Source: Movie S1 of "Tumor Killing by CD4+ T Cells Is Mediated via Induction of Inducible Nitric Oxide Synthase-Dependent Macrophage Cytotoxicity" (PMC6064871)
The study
The authors use a mouse multiple myeloma model (MOPC315 plasmacytoma cells, BALB/c background) to study how CD4+ T cells and macrophages act on tumour cells, comparing resting macrophages with macrophages activated by IFN-γ/LPS.

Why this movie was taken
It is the non-activated condition of a live-imaging co-culture assay; a companion movie uses IFN-γ/LPS-activated macrophages. Mouse peritoneal macrophages are labelled with CFSE (green) and lie in the lower part of the field. MOPC315 cells are the round, unlabelled suspension cells seen in the transmitted-light image. Propidium iodide (red) marks dying cells. Single panel, one image every 10 min; the printed clock (h:min) runs from 00:10 to 17:30. The methods describe live imaging on a confocal microscope with a 20× objective at 37°C and 5% CO2. No scale bar is shown. Whether the cells here are under a Matrigel overlay is not stated in the caption.

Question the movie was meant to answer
What happens over time to tumour cells cultured with non-activated macrophages, and does it depend on their position relative to the macrophages?

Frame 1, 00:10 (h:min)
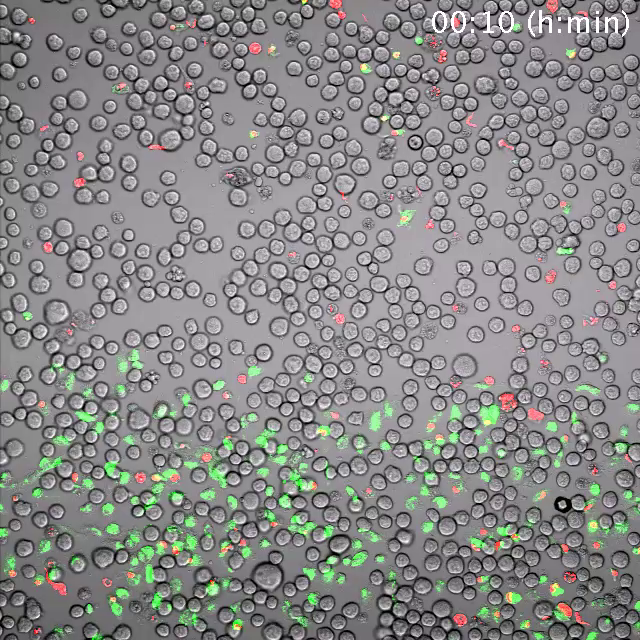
MOPC315 myeloma cells, malignant plasma cells that grow in suspension, share this dish with peritoneal macrophages, which adhere, probe their surroundings and clear dead cells. In other work, IFN-γ plus LPS drives macrophages to kill tumour cells, partly through diffusible products such as nitric oxide. Without that stimulus they usually scavenge but kill poorly. The movie asks whether these non-activated macrophages harm or restrain the tumour cells. Confining them to one side provides an internal comparison: contact-dependent or short-range killing should appear first among the macrophages, while tumour cells farther away report on general culture health.

At the start, most MOPC315 cells look viable in both zones: they are round, smooth-edged and exclude propidium iodide. Their sizes vary, and the largest may be close to division or polyploid. The CFSE-labelled macrophages lie between and against tumour cells, some irregular or elongated as expected of adherent cells, with a few strays beyond the main zone. Propidium iodide already marks scattered bodies in both regions, and some shrunken, granular cells are present, so this is baseline death that predates filming. Where propidium iodide overlaps CFSE, the macrophage may itself be dying, or may be holding or overlying a dead cell; one frame cannot separate these.

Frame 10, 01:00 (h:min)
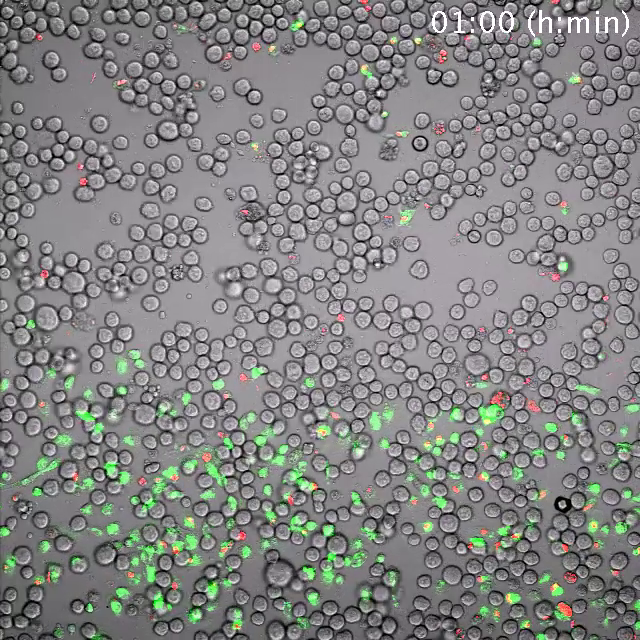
MOPC315 cells are rearranging and already dividing in both zones. They gather into chains and small clumps, open gaps between them, and in places stack out of the focal plane. Neighbouring groups shift in different directions, so this is not one uniform drift; local convection, settling and weak adhesion probably all contribute. Between about 00:30 and 00:50, a swollen round cell in each zone pinches into two equal daughters, the one among the macrophages by 00:40. Nearby non-activated macrophages therefore do not block mitosis. Most CFSE-labelled macrophages hold their positions, though one stray in the far zone has rounded up against a tumour clump.

Tumour-cell death here does not require a nearby macrophage: in the far zone, one large, smooth cell becomes a blebbed cluster between about 00:30 and 00:40, still without clear propidium iodide signal. That suggests early apoptosis with an intact membrane, probably spontaneous. The baseline propidium iodide signal falls sharply, by roughly half in the far zone and less among the macrophages, as old corpses fade, drift or break up. After 50 minutes there is no sign of local killing, but this is early.

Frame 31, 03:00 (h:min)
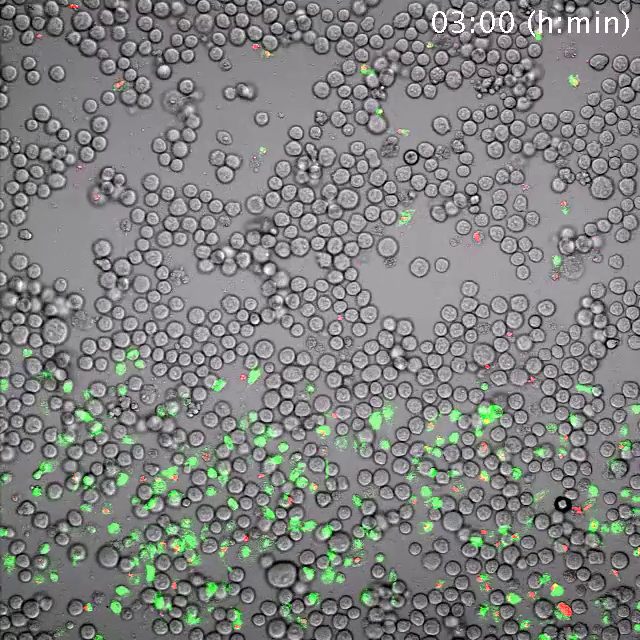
The MOPC315 cells are still mostly alive and are multiplying beside the non-activated macrophages. Round, dye-excluding cells remain interspersed with CFSE-labelled macrophages, and one touching an elongated macrophage splits into two daughters between about 02:50 and 03:00; far cells divide too, one by 02:40. Just beyond the border tumour cells draw into a tighter sheet, while elsewhere they stack into clumps. Movement explains most of that pattern, but division adds cells: an unsynchronised population always has some cells ready to divide, so two hours is long enough to see it.

Apoptosis continues sporadically in both zones: blebbed clusters become more obvious at the macrophage border and also far away, so proximity is not clearly decisive. Some new propidium iodide-positive bodies appear, but more are lost, including a large patch beside a macrophage cluster. Macrophages may have cleared some, but uptake is not visible and far-zone bodies fade too, so propidium iodide here does not count cumulative deaths. Most macrophages stay anchored, though one elongated cell has become compact, perhaps by retracting its processes.

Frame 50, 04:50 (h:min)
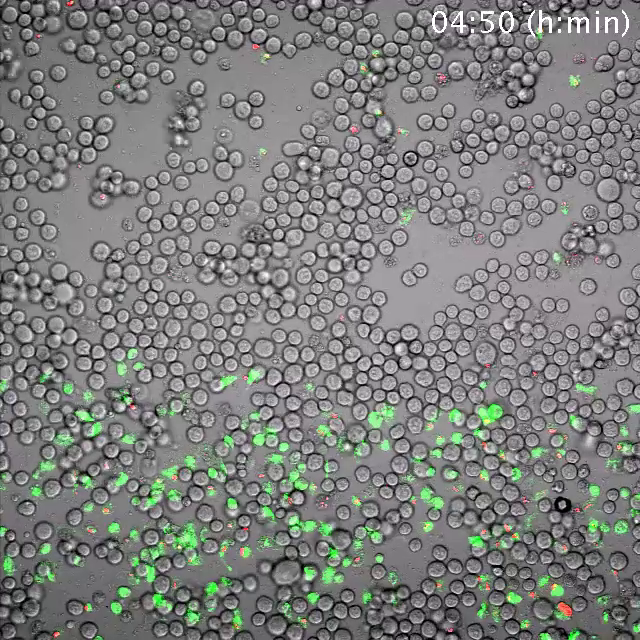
MOPC315 cells keep dividing in both zones, while some earlier apoptotic cells lose membrane integrity. In the large clearing, an isolated swollen cell furrows at about 03:30 and becomes a pair of daughters. Among the macrophages, a cell in contact with CFSE-labelled neighbours divides by about 04:10. The non-activated macrophages clearly tolerate mitosis beside them. Intact cells also settle into a more continuous layer beyond the border, by movement and division together.

At the border, a blebbed cluster that was largely propidium iodide-negative at 03:00 carries a distinct signal by about 04:20. CFSE-positive material lies against it, so a macrophage may be engaging the remains, though engulfment is not visible. Far away, new signals also appear, some at or near granular bodies already present. Blebbing followed by dye entry fits apoptosis progressing to secondary necrosis. New signals are more frequent in the macrophage zone during this interval, but dying macrophages may contribute, so this is not proof of tumour killing.

Most macrophages remain anchored, but one near the border stretches toward a neighbour without obvious harm to adjacent tumour cells.

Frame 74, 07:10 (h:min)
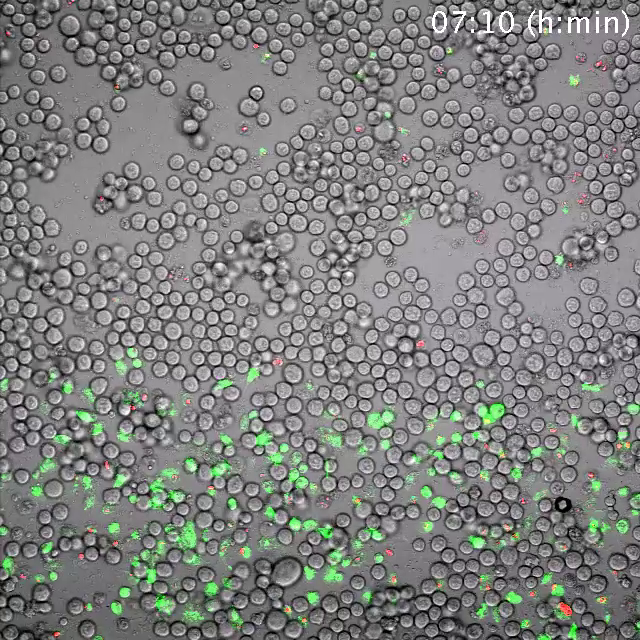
MOPC315 cells remain mostly viable and keep multiplying in both zones. A tumour cell beside a CFSE-labelled macrophage has split by about 05:00, and another divides outside the macrophage zone by about 05:40. The pair in the large clearing, itself the product of an earlier division, is joined by other cells to form a small group, so movement and division together are filling the space.

Death continues on both sides. Propidium iodide enters one body among tumour cells just past the border by about 06:40, with no CFSE-labelled macrophage touching it, and others become positive far away. One appears near stretched macrophages, and by about 06:50 the earlier blebbed border cluster gains a second signal. New signals are about equally numerous in the two zones although the macrophage zone is the smaller, so they are denser there. Dying macrophages or debris gathered near them could account for some of this; a modest local effect is not excluded, but nearby round cells stay intact.

CFSE-positive specks persist around the border cluster, perhaps a macrophage handling debris or its own fragments; uptake remains unresolved. The stacked clumps persist, and most macrophages remain anchored.

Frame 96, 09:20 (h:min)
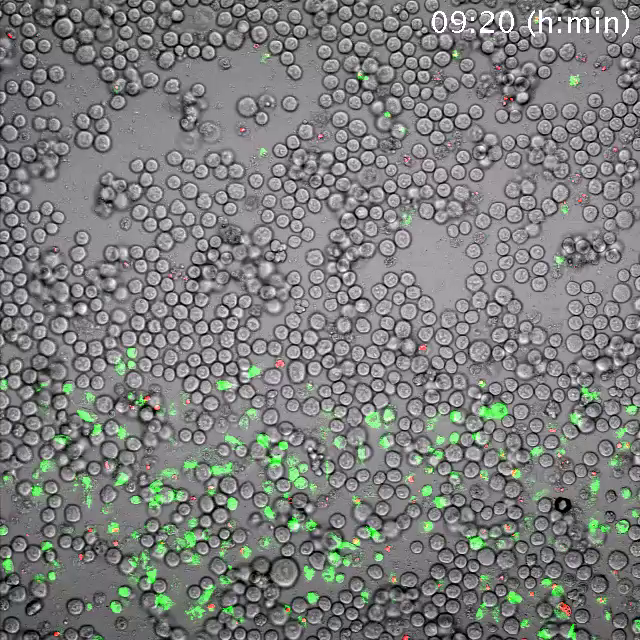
MOPC315 cells keep dying one at a time in both zones, while most neighbours exclude propidium iodide and others divide. At about 07:50 one cell in the macrophage zone and one far away each become two daughters, so proliferation continues on both sides.

In a stacked clump far from the main macrophage zone, propidium iodide appears among granular bodies by about 08:10 and persists. In the border cluster, the second signal seen at 07:10 is lost by about 07:40, returns by about 08:30 beside the CFSE-positive specks, and is joined by another by 09:20. The gap may reflect a body moving out of focus rather than repair. These sites already held damaged cells, so late membrane rupture after apoptosis is the likeliest reading; at the border a dying macrophage could also contribute.

New blebbed clusters without clear propidium iodide are visible by 09:20, one among the macrophages and another in the tumour sheet beyond them, so early apoptosis also continues on both sides. The sheet near the border remains tightly packed and intact, arguing against a spreading toxic effect.

Most macrophages stay anchored with small shape changes. The persisting debris suggests slow or incomplete clearance.

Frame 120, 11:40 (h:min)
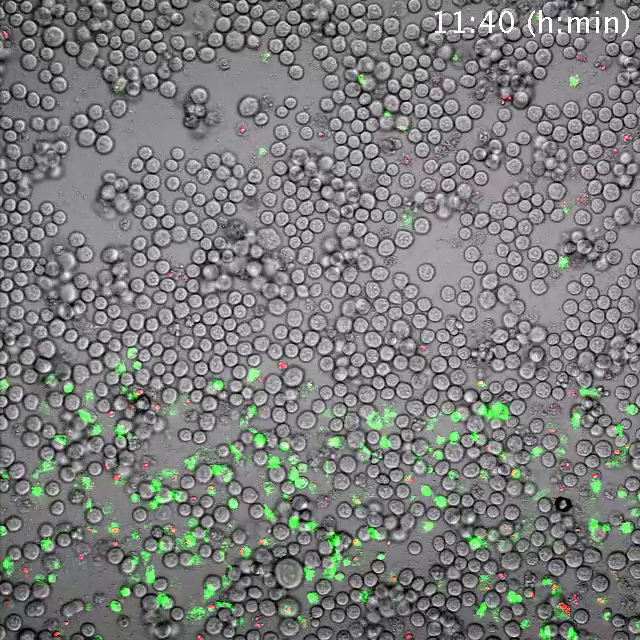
Most MOPC315 cells remain viable and some divide in both zones, although most of this interval's new propidium iodide signals are in the macrophage zone. A far cell is furrowing at about 11:00, and one among the macrophages has become two by about 11:10, so those that survive there still proliferate.

One body in the macrophage zone becomes strongly positive by about 10:50 and persists, and the dying border cluster adds another signal nearby. Round, dye-excluding tumour cells still surround both sites, so this looks like late membrane rupture of single cells rather than a wave of macrophage killing. Either dying cell could be a macrophage.

Far from the macrophages, a sharply blebbed cell visible through about 10:50 becomes a faint granular remnant by about 11:20, without clear propidium iodide. It has probably fragmented, though slipping out of focus is possible, so dye alone still undercounts death.

The border macrophage stretching toward its neighbour rounds up by about 11:20, probably by retracting its processes or detaching. Neighbouring tumour cells stay intact. Tumour cells also edge further into the large clearing, through movement and added daughters.

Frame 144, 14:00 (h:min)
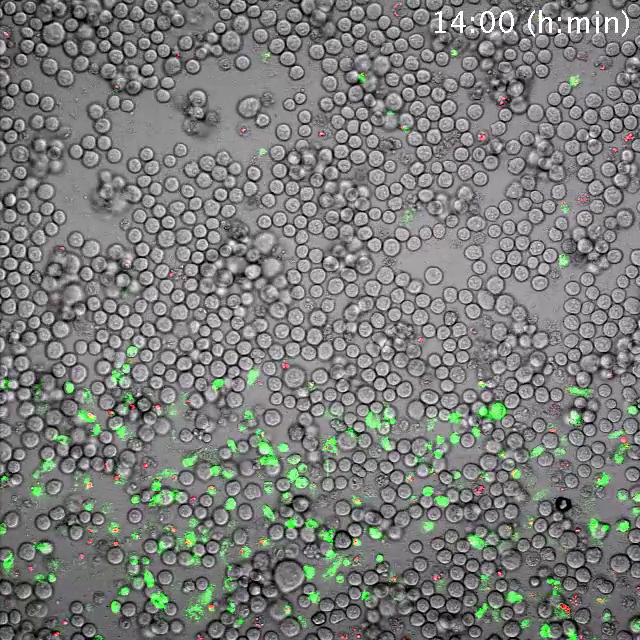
MOPC315 cells remain mostly viable and keep dividing in both zones, while earlier damaged cells progress to membrane rupture. Between two CFSE-labelled macrophages, a tumour cell elongates at about 12:40 and is two cells by 12:50; another deeper in their zone furrows by about 13:50. Outside, a cell divides by about 12:10.

Among the macrophages, a granular body already present at 11:40 becomes propidium iodide-positive by about 12:50. Beyond the main macrophage zone, a stacked clump gains signal by about 13:00 and another site by about 13:20. Ruptured bodies lie beside intact neighbours on both sides, which fits sporadic apoptosis better than broad macrophage killing.

Near the border, propidium iodide appears over an elongated CFSE-labelled macrophage by about 12:30 and stays there through 14:00. This macrophage may be dying, or may have taken up or come to overlie a dead fragment; no engulfment is visible. The nearby border cluster loses its strongest signal by 12:30 while CFSE-positive specks persist, consistent with dispersal, fading or partial clearance.

Tumour cells encroach on the far clearings and stay closely packed near the border, so the macrophages impose no expanding cell-free zone.

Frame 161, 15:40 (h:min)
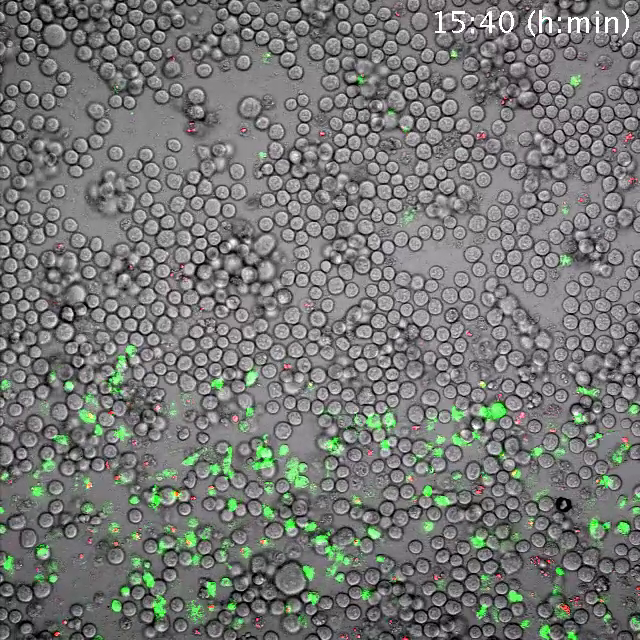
MOPC315 cells continue to die sporadically in both zones and to divide in both, with most of this interval's new propidium iodide signals among or beside the non-activated macrophages. A tumour cell in the macrophage zone splits into two at about 14:40, and one in the far zone has done so by about 15:20, so growth continues alongside these deaths.

A body near the border becomes positive by about 15:00, and more dye-positive fragments gather deeper in the macrophage zone. Far away, a small, already granular clump beside a large clearing gains signal by about 14:30 and keeps it. That again fits late membrane rupture in damaged cells. The extra signals near macrophages could reflect a modest local effect, but macrophages may be among the dead, and intact tumour cells still surround them.

Within the macrophage zone, propidium iodide brightens over CFSE-labelled material by about 14:50 and persists. This could be a dying macrophage or one holding or overlying a corpse. Another macrophage becomes narrow and elongated by about 14:20 and stays so, which suggests an active, anchored cell. The old border cluster is now a looser granular remnant, consistent with breakup, perhaps with partial clearance.

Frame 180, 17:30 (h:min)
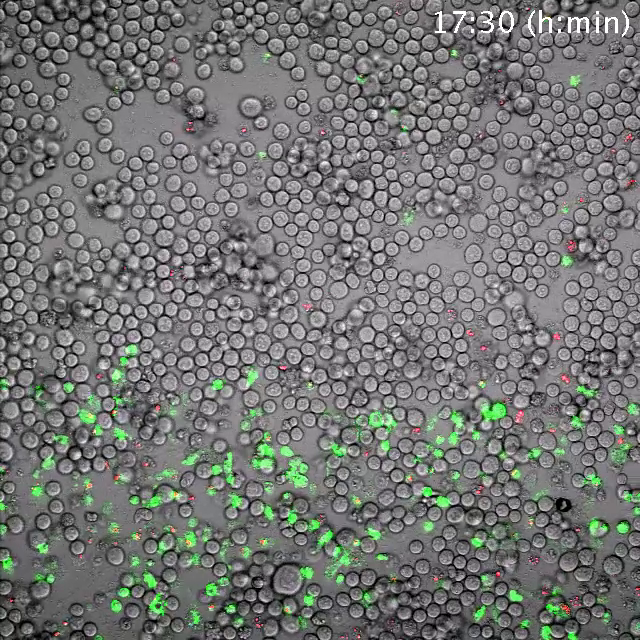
After more than 17 hours, MOPC315 cells are still dividing beside the non-activated macrophages, with no killing zone around them. At the border, a swollen round cell close to CFSE-labelled macrophages splits into two daughters between about 16:30 and 16:40, and both stay intact to the end. Another cell divides in the outer sheet by about 16:00. Round, dye-excluding cells are now clearly more numerous than at the start: roughly half again as many outside, and a little under a third more among the macrophages.

Deaths continue singly. Past the border, one cell becomes a blebbed cluster by about 16:40 and stays propidium iodide-negative, consistent with apoptosis, while other bodies turn positive at about 16:00 and 17:10. A strong far signal, present from about 16:50, sits next to a stray macrophage, so local contact could matter there. New signals are about as many in the two zones, but the macrophage zone is smaller, so the modest proximity effect considered at 15:40 is not ruled out; some of those dead may be macrophages.

At the border, an elongated CFSE-labelled group separates into compact bodies, probably by process retraction. Some other macrophages form rings; they may be curving around unlabelled cells, but engulfment is unresolved. Tumour growth plainly outpaces loss in both zones.

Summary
MOPC315 cells keep dividing for the whole movie, next to the non-activated macrophages as well as far from them. Swollen round cells pinch into paired daughters in every interval from 00:10 to 17:30 and in both zones, some while close to or touching CFSE-labelled cells. Round, dye-excluding cells rise from about 520 to 785 in the outer zone and from about 315 to 405 in the macrophage zone, counted by shape, with stacked cells undercounted. The cells also rearrange into sheets and clumps by 03:00 and later fill the clearings, by movement and division. Macrophages mostly stay anchored, stretching, retracting and forming rings; I could not confirm engulfment. Scattered cells in both zones bleb, and some damaged bodies later take up propidium iodide, consistent with apoptosis followed by membrane rupture. About half the initial signal is gone within the first hours, so the dye is not a cumulative count. Without IFN-γ/LPS these macrophages probably lack much of the nitric oxide output tied to inhibition of MOPC315 growth in other work (PMC5662546).

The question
With non-activated macrophages, tumour cells survive and proliferate for over 17 hours wherever they lie. The movie answers this fairly clearly: growth outpaces loss in both zones, and no killing zone forms. Position is not completely neutral. New dye-positive bodies are about three times denser per area in the macrophage zone. That zone already had about twice the density at the start, its number of positive bodies stays near 40 to 55 throughout, and roughly a third of its new ones touch CFSE, so dying macrophages or collected debris may explain much of it. In the companion movie with activated macrophages, positive bodies in the macrophage zone climb from about 10 to 175 and spread past the border, which shows what killing looks like in this assay. Weak inhibition near resting macrophages remains possible, since there is no macrophage-free field.

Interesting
1. Tumour cells start at similar density in the two zones but increase by about 50% outside and about 30% among the macrophages. This could be mild growth restraint, extra death, movement across the border, or cells hidden by label and stacking. Confidence in growth in both zones is high, and in the difference low. Tracking nuclear-labelled tumour cells, with EdU and a macrophage-free control, would separate these.

2. A very large tumour-like cell in the macrophage zone appears in every frame from 00:10 to 17:30, apparently without dividing or dying, while smaller neighbours divide. It may be polyploid or arrested. I am fairly sure that it persists, but not of its state or identity. A DNA-content dye, a plasma-cell marker and a cell-cycle reporter would test this.

3. Several stacked tumour clumps far from the main macrophage zone hold nearly the same places from 03:00 to 17:30 while the sheet around them rearranges. Cell-cell adhesion, sticky apoptotic debris or an unlabelled adherent cell could anchor them. Confidence is moderate for persistence and low for cause. Z-stacks, adhesion-blocking antibodies, DNase and staining for stromal cells or unlabelled macrophages would help.

